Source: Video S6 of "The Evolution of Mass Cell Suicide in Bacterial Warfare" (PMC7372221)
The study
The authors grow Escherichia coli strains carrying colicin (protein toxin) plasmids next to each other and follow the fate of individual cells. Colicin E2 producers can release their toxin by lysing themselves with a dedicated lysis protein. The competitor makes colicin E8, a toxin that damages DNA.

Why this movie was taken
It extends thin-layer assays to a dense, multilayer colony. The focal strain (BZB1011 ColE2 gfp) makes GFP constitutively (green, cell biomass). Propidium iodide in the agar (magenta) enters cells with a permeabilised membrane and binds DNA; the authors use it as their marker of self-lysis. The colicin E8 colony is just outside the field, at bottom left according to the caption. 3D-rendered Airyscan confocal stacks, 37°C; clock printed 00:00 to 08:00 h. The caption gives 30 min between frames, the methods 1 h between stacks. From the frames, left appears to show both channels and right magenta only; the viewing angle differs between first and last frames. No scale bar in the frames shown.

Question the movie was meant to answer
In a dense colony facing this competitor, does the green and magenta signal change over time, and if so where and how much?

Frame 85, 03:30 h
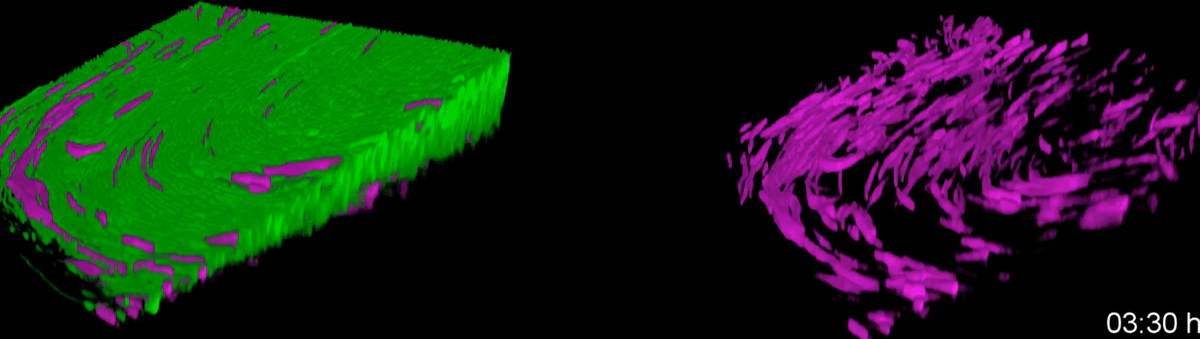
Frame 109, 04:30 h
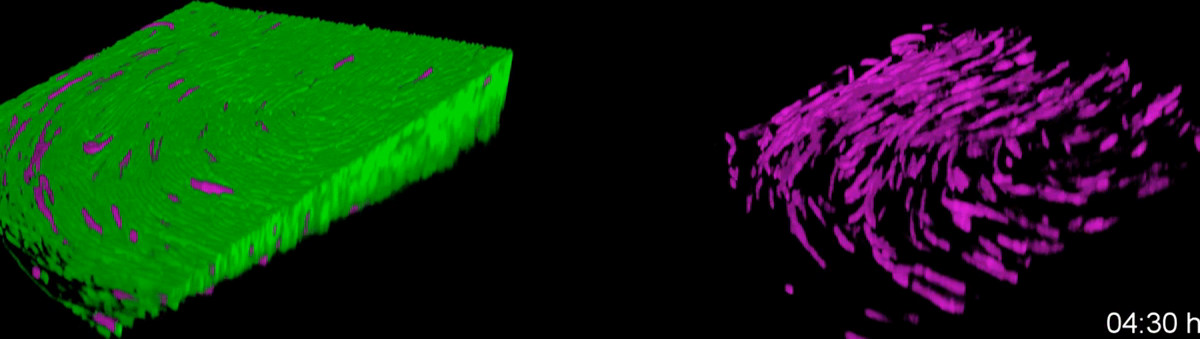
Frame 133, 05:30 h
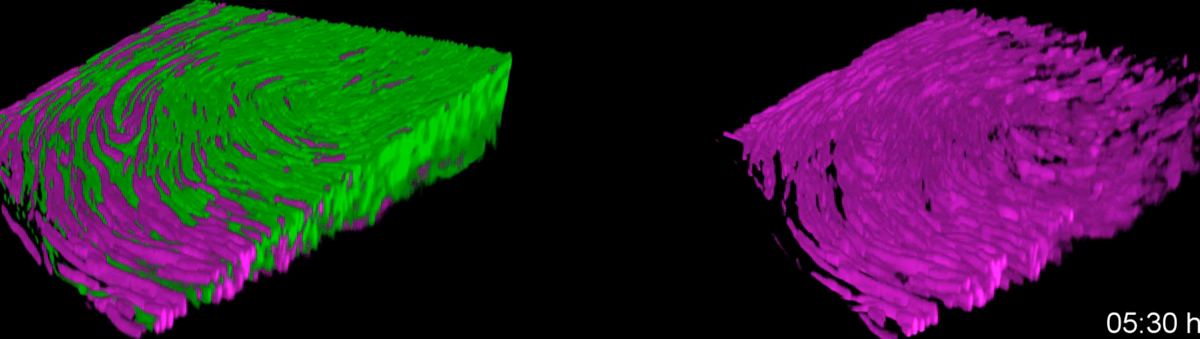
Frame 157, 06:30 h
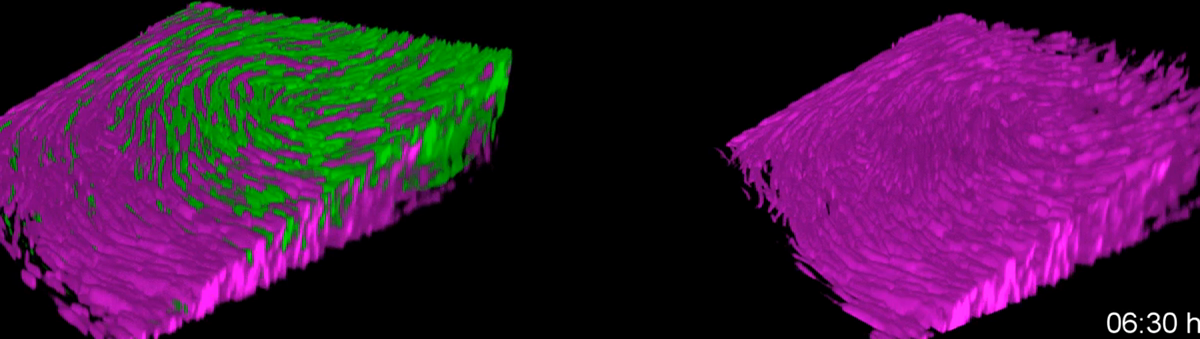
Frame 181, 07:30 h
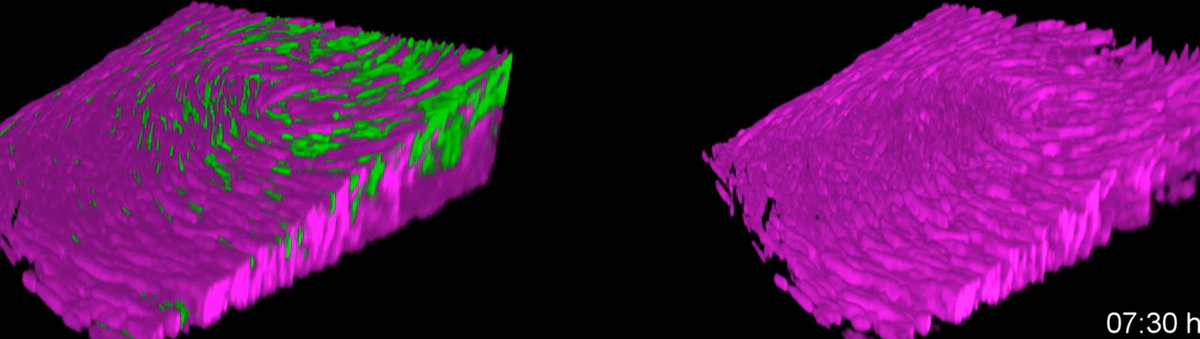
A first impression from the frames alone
In the second wave, buried staining appears almost across the field while surface staining travels slowly. Seen: between 04:30 and 05:30 the propidium-only view goes from separate rods to a nearly confluent mass over most of the block. The flat GFP surface is replaced mainly near the margin by 05:30 and is still being lost at the far corner at 08:00. The two layers therefore seem to have different kinetics: near-synchronous at depth, travelling at the surface. Inference: deep cells may share a trigger such as toxin build-up, or oxygen or nutrient limitation, while surface cells follow a lateral front. Projection of several layers can make moderate deep staining look confluent.

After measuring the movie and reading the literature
Lysis spreads faster at the block's base
In one movie of a dense bacterial colony under toxin attack, staining that marks self-lysis crosses the lowest layers roughly 1.5 to 2 times faster than the flat upper face and usually gets there first, but it still travels rather than appearing everywhere at once, and imaging blur could explain some or all of its lead.

What could not be tested comes first: there is one 3D movie, one colony and one vertical cut face, no raw optical sections and no blur correction, so neither replication nor cause can be settled.

A colony of colicin E2 producers faces a colicin E8 colony; self-lysed cells take up propidium iodide. The first reader saw the stain-only view fill in between 04:30 and 05:30 while the flat green face turned magenta slowly, and proposed near-synchronous lysis at depth against a travelling front at the surface.

The contrast is there: at 05:30, in three of four bins beside the cut face, surface staining is 0.00-0.19 and stain-only coverage 0.87-1.00. Projection contributes, because stain-only coverage rises from 0.19 to 0.86 along the back edge as sight lines lengthen.

The block's front-right side gives depth against distance without projection. Half-staining at the surface comes at 5.01, 6.65, 6.83, 6.52 and 7.23 h from the nearest to the farthest of five bins. In a basal band fixed by the green floor before the wave it comes at 5.18, 5.90, 6.28, 6.06 and 6.68 h; just above the floor of each time point, at 5.27, 5.45, 5.70, 5.84 and 6.34 h. The base therefore leads in 4 of 5 bins, by about 0.5-1.2 h, and crosses the field in 1.1-1.5 h against 2.2 h. It is not synchronous: at 06:00 basal staining still falls from 1.00 to 0.15 across the bins.

Evidence against a tilted front: no lead in the nearest bin, overlapping intervals in the second under the stricter definition, little difference from the surface in shallow fixed-depth bands, and leads about the size of one or two clock steps. Evidence against a merely tilted front, towards synchrony: short-sight-line coverage near the floor of 0.83-1.00 in four bins at 05:30, although sensitive to registration, and one interior position with more stain than the cut face predicts.

The cause is open. Toxin might arrive through agar below, but the face touching agar is not stated. Optics may serve as well: the stain deepens the rendered floor, and the lead shrinks when that extension is excluded. Starvation alone is unlikely, as colonies lacking the plasmid show no PI rise (Fig. S2).

The paper plots total lysed biomass at 0 and 8 h against distance (Fig. 3D) and nothing by depth. The nearest opened work besides it describes depth-dependent starvation death after 1-2 days (PMC12106844).

Verdict: different kinetics by depth are supported in this one section; near-synchrony and a shared trigger are not.

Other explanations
1. Toxin reaches basal cells first through the agar. For: the competitor was spotted about 1 mm away on the same agar; base leads in 4 of 5 bins. Against: untested; which rendered face touches agar is not stated, and Fig. 3C does not settle it. About 30%.
2. Optical lead: strong PI blurs along the optical axis and may reach deeper than GFP. For: the any-colour floor sinks from 46-68 px at 04:30 to 70-92 px at 06:00 in 4 bins, and near the margin magenta lies below the green floor; the lead shrinks when the pre-wave floor is used. Against: it does not vanish then. Growth could also lower the floor. About 45%.
3. Shared deep trigger (toxin build-up, oxygen or nutrient limitation). For: fast basal spread, interior excess. Against: basal gradient; the WT colony without the colicin plasmid shows no PI rise at 8 h (Fig. S2), which speaks against starvation death alone but not against an effect on colicin-driven lysis. About 15%.
4. Projection only. For: back-edge test. Against: the unprojected cut face shows the basal lead. About 10%.
5. Threshold or saturation. Against: surface and fixed-depth times unchanged at thresholds 30, 40, 70 (not repeated for basal bands); saturated PI pixels at most 2.3%. Under 5%.

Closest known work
PMC7372221 (opened; source): same colony and the lateral dependence of self-lysis. New here: timing by depth.
PMC12106844 (opened, passages): E. coli colonies develop vertical nutrient and oxygen gradients and an interior death zone in 1-2 days. Same: death differs with depth. Different: no colicin, starvation-driven, much later, and the zone lies between agar and top surface.
PMC7055308 (opened, passages): lysis timing of colicin E2 producers shifts with carbon source. Same: toxin system and lysis timing, which could vary with local nutrients. Different: no depth axis in the passages read.
PMC4353708, PMC5157957, PMC6411370: search abstracts only.
What is left as new: a self-lysis front tilted in depth, in one field; not found in these searches.

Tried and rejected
My first draft called the finding mainly a projection artefact. It leaned on fixed-depth bands that miss the base, because the floor deepens away from the margin; floor-referenced bands overturned that. A fixed panel offset was replaced by per-time registration. Effective layer numbers from surface and PI-only fractions (10-39 at some positions) were too unstable to use. Thirds of local thickness were capped at 89 px and are superseded by a check. Thin-layer movie mmc6: half-maximal PI moves from about 103 to about 127 min between nearest and farthest bins, a lateral lag without depth information. Not run: raw optical sections, a second 3D colony, and a point-spread correction; none is available here.

